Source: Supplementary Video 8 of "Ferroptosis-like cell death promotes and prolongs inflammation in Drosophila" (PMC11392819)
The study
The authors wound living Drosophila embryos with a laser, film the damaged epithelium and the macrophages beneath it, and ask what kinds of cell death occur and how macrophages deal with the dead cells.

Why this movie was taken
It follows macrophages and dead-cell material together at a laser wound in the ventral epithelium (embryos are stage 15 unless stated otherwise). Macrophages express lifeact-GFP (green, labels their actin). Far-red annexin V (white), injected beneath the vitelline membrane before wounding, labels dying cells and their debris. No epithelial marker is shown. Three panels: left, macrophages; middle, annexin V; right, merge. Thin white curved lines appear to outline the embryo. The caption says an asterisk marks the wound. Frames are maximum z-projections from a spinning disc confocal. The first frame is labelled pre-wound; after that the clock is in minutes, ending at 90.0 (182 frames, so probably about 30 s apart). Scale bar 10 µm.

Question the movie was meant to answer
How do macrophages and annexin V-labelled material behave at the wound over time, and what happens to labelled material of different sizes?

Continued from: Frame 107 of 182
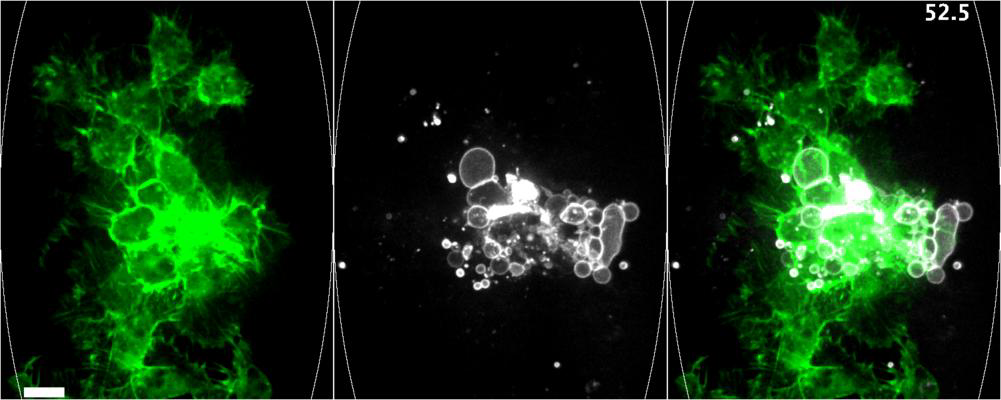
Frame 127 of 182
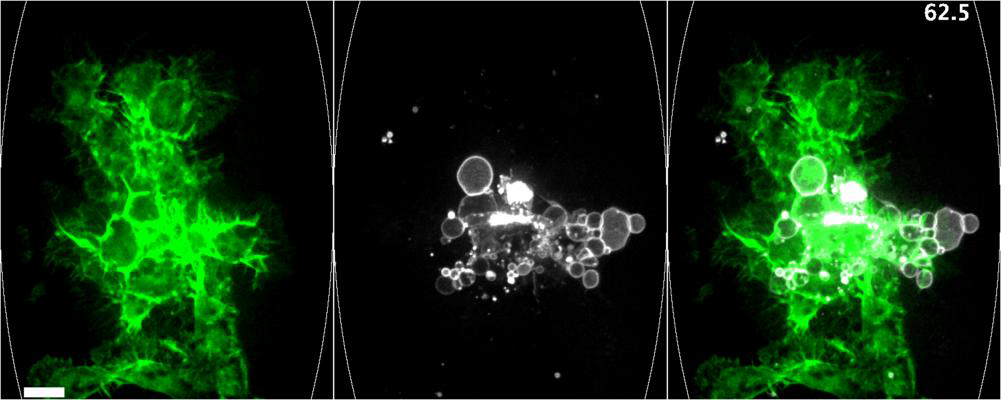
Macrophages flash actin around vesicles they may already hold. Within one cell at the wound, a vacuole about 4 µm wide with a dim annexin V outline gains a bright, complete actin ring at 59 min, faint by 59.5; the outline is there before the flash and remains afterwards. A coat that comes and goes on a vesicle already in place suits a phagosome better than a first attempt at engulfment. In cultured mammalian macrophages, actin similarly assembles and disassembles around phagosomes holding yeast (PMC2920849), though a passing squeeze on a sac outside the cell could look alike here.

An actin arc has instead stayed beside a dim, roughly 8 µm sac for the whole 10 min, turning angular and spiky without visibly taking it in, as a stalled cup might. At one end, the macrophage beneath the small sacs rounds up at 56 min, then spreads spikes again; its spotted, annexin V-lined body of about 5 µm stays within the cell's outline.

The 9 µm sphere persists, and the long sac at one end shortens and rounds, probably as tension relaxes. Smaller vesicles gather into fewer clusters near the macrophages. Along the axis, scattered neighbours close into a broad column touching the mass, so recruitment has renewed.

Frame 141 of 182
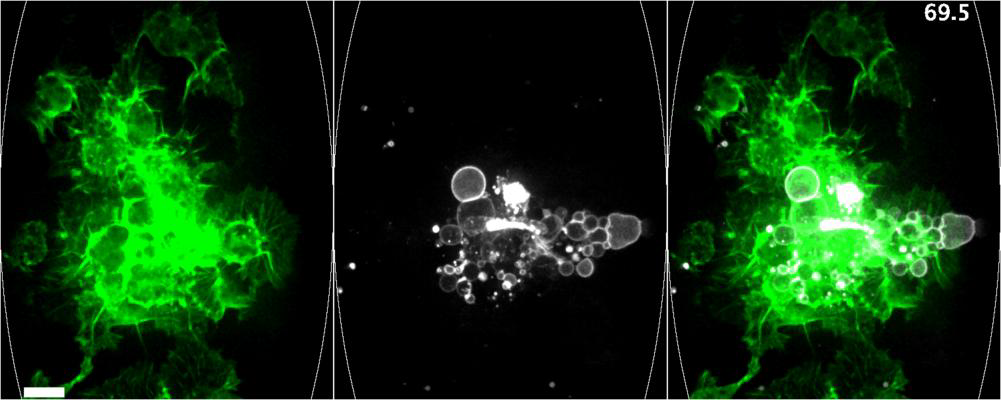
Macrophages are consolidating at the wound by drawing in neighbours from one side along the axis while losing others, so the column I called renewed recruitment was short-lived. Over about 2 min, cells on one side pull their bodies into the mass, leaving a gap crossed by thin tethers, probably slow-detaching rears. On the opposite side, two cells round up and move away. Actin thickens across the mass, from contraction, cell overlap or both.

Small debris increasingly sits with these cells: a row of vesicles beside the wound disperses into rings and bright 1-2 µm spots, and nearly all compact spots now overlie actin-rich cells, suggesting uptake or internal processing. Another actin flash, at 66-66.5 min, rings a dim annexin V vesicle that was already present, repeating the pattern seen at 59 min. At one end, the spiky macrophage rounds into an actin rim about 8 µm wide around several small vesicles.

The 9 µm sphere persists uncoated. The terminal sac rounds up and its outer bulb dims almost to background, perhaps as it tilts out of the imaged depth. The beaded rim smooths into a solid bar, consistent with dead membrane being compacted.

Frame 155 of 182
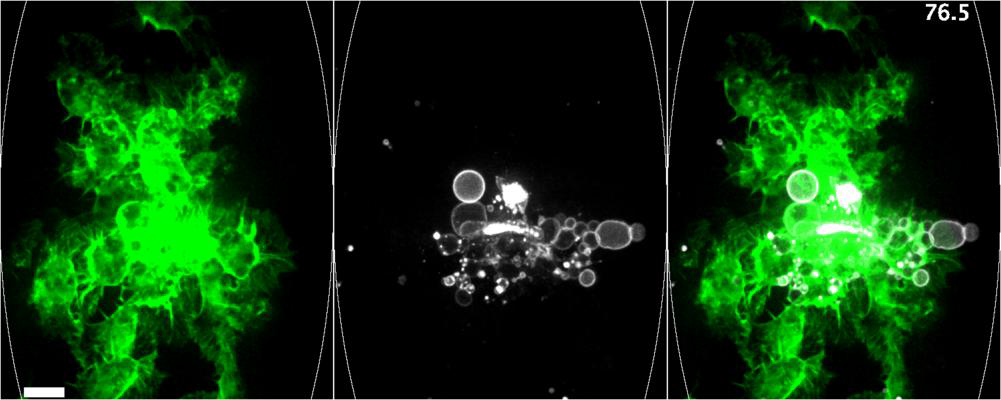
Macrophages regroup around the wound from both directions along the axis, so the losses I noted last were temporary and cells seem to exchange with the mass rather than simply accumulate. On one side, two spread cells leave their outer neighbour within about 5 min, opening a gap behind them as their bodies join the cluster. On the other, fans refill the gap from about 72 min and become thick columns touching it.

Actin coats on medium vesicles last a minute or less. In the macrophage at one end, a bright ring closes around an annexin V vesicle about 4 µm wide at 72 min and has gone by 72.5; at 75.5 min another rings a dim vesicle near the opposite end. Both vesicles were labelled before the coat and keep their size afterwards, so these again look like flashes on held vesicles, or brief squeezes, rather than the moment of uptake. Several small rings give way to bright spots, probably by uptake or collapse.

The actin arc still hugs the dim 8 µm sac, strengthening the stalled-cup idea. The larger sphere persists unwrapped at nearly 8 µm, and the terminal sac keeps its dim outer bulb.

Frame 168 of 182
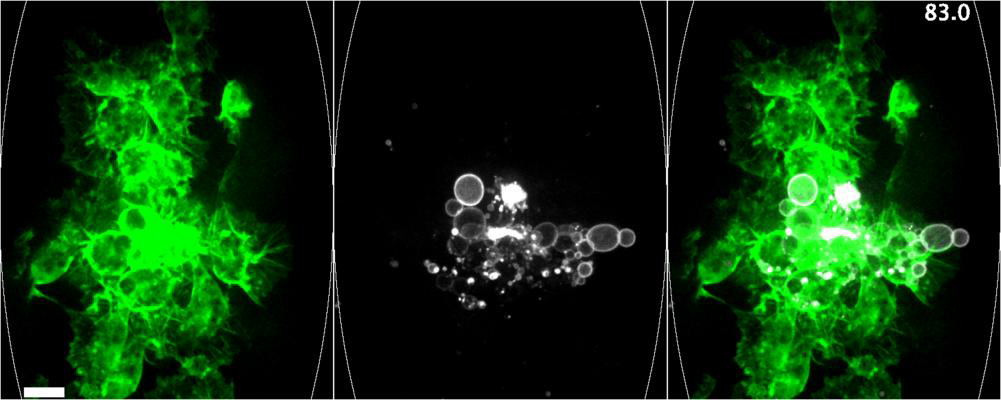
Macrophages come closest to enclosing a large membrane sac here, but do not visibly consume it. From about 81 min the actin arc beside the dim 8 µm sac borders a sharper, darker hollow, about 6 µm wide, on nearly all sides. This fits a cup that has advanced late, or a vacuole pressed against the sac, whose annexin V outline survives. The larger sphere beside it shrinks slightly but stays uncoated, and a new vesicle of about 4 µm emerges between them, perhaps by budding or swelling of dead membrane.

Small debris keeps changing: several rings give way to bright spots among the macrophages, and the compacted bar shortens and becomes uneven, probably from tearing or uptake.

At the wound margin, one actin ring about 10 µm wide rounds up by 79.5 min, then opens into spikes, suggesting a macrophage body rather than a phagosome. Along the axis, the column joining the mass separates into rounded cells linked by thin lamellae, and another macrophage abruptly compacts at the side, so turnover continues.

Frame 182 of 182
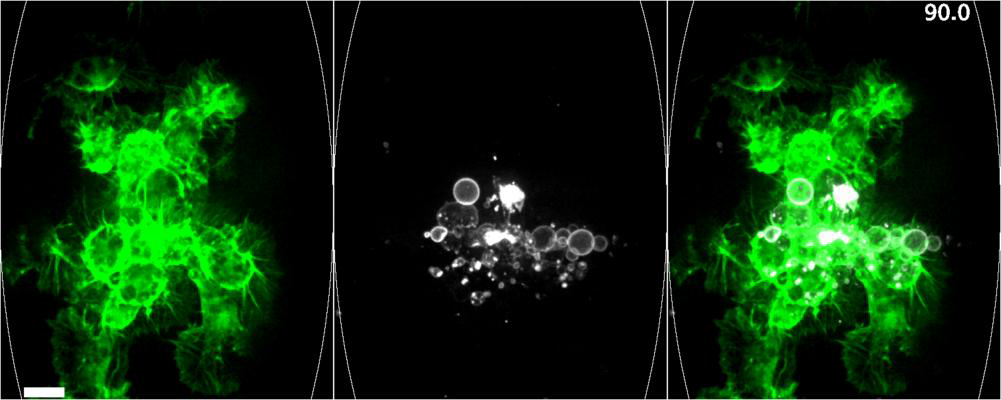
Macrophages end the movie with the large sacs still uneaten, but they come close to capturing a medium vesicle. The actin border beside the dim sac holds until about 86 min, opens into finger-like spikes by 86.5 and is gone at 87.5. The sac remains, less regular and dotted with bright spots, so a stalled cup still fits, though a vacuole pressed against it is possible. The larger sphere shrinks to about 6-7 µm without a coat.

The new 4 µm vesicle slips past the dim sac to the nearest macrophage, which meets it with a U-shaped actin cup at 86.5 min that closes to a full ring by 87. The vesicle then brightens, dents and stays within an actin-edged hollow at the cell's edge, the best engulfment candidate in the movie, although depth is collapsed. Brief actin rings also mark other vesicles at about 86 min.

Between 86 and 90 min, the terminal sac rounds up, shrinks slightly and shifts inward by about 5 µm with its outer bulb, through traction or recoil. The macrophage there rounds up as bright spots replace nearby vesicles, probably ingested fragments.

Along the axis, cells compact and gaps open while the isolated lateral macrophage spreads back into contact. After 90 min, uptake of small debris is likely, whereas large sacs are gripped and deformed, never visibly swallowed whole.

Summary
Laser damage kills a patch of epithelium, and macrophages beneath it turn from patrolling to handling dead membrane. Torn cells expose phosphatidylserine to annexin V, which outlines an oval about 40 µm long within 30 s and strengthens by 3 min. Nearby macrophages polarise from about 5 min, form a nearly continuous actin-rich layer beneath it by 10 min, and bring in whole cell bodies by 12.5 min. Dying cells at the rim then inflate annexin V-edged sacs up to about 11-12 µm long, conspicuous by 16.5 min. In a companion movie of the same study, rim cells carry a necrosis dye as well as annexin V, so these are probably swollen necrotic corpses or their blebs. Macrophages reach around, press on and probably pull the sacs, but their actin loops usually dissolve within minutes. Most sacs fold, slide and refill rather than break. Compact annexin V spots of 1-2 µm rise from about 14 at 26-34 min to about 30 at 90 min, and by then nearly all lie over actin-rich cells. Neighbours repeatedly join and leave the mass. At 90 min, rounded macrophages carry bright spots, compacted dead membrane remains, and several large sacs persist. Closure of the epithelium cannot be judged without an epithelial marker.

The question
The movie answers partly. Macrophages gather quickly at the wound (frames 12-27) and remain for 90 min. Large sacs, about 6-11 µm, are contacted and deformed, but none is visibly swallowed whole: an actin loop fails in frames 44-52, a thin veil over a sac is lost in frames 62-66, and a near-complete border opens between frames 168 and 182. Small material, about 1-2 µm, increasingly overlaps macrophages (frames 77, 107 and 182), so uptake is likely. Medium vesicles, about 4-5 µm, get brief actin rings (frames 70, 120, 134, 146 and 153) and usually persist; one is cupped and ringed by a macrophage at frames 175-176 and held there to the end. In earlier work on these macrophages, most phagocytic cups peaked at 25 µm² or less, although some far larger cups formed (PMC7262594), which fits a practical size limit. Size-dependent handling is therefore well supported, but projections cannot prove internalisation, and no sac was followed from tearing to ingestion.

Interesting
1. Dead membranes balloon minutes after wounding, and some sacs stay round for over half an hour or refill after folding. They may be osmotically swollen blebs that reseal. Ballooning is clear; resealing is a guess. Test by changing osmolarity and adding dyes that enter only leaky sacs.

2. Actin borders a dim 8 µm sac from about 51 min, nearly surrounds a hollow beside it at 81 min, and vanishes by 87.5 min. A phagocytic cup may stall because the target is too large, soft or tethered. In a companion movie, macrophages hold a swollen single-cell corpse for over an hour before it collapses into fragments. I am moderately unsure, since a vacuole could look similar. Test with macrophage-membrane and PIP3 reporters in three dimensions, and beads of varied size and stiffness.

3. Actin flashes for a minute or less around vesicles that annexin V already outlined and still outlines afterwards. Similar flashes form on phagosomes in mammalian macrophages (PMC2920849), so some vesicles may already be inside. Confidence is high for the flashes, low for their meaning. Test with phagosome-membrane, Rab7 and pH reporters, and in *draper* mutants.

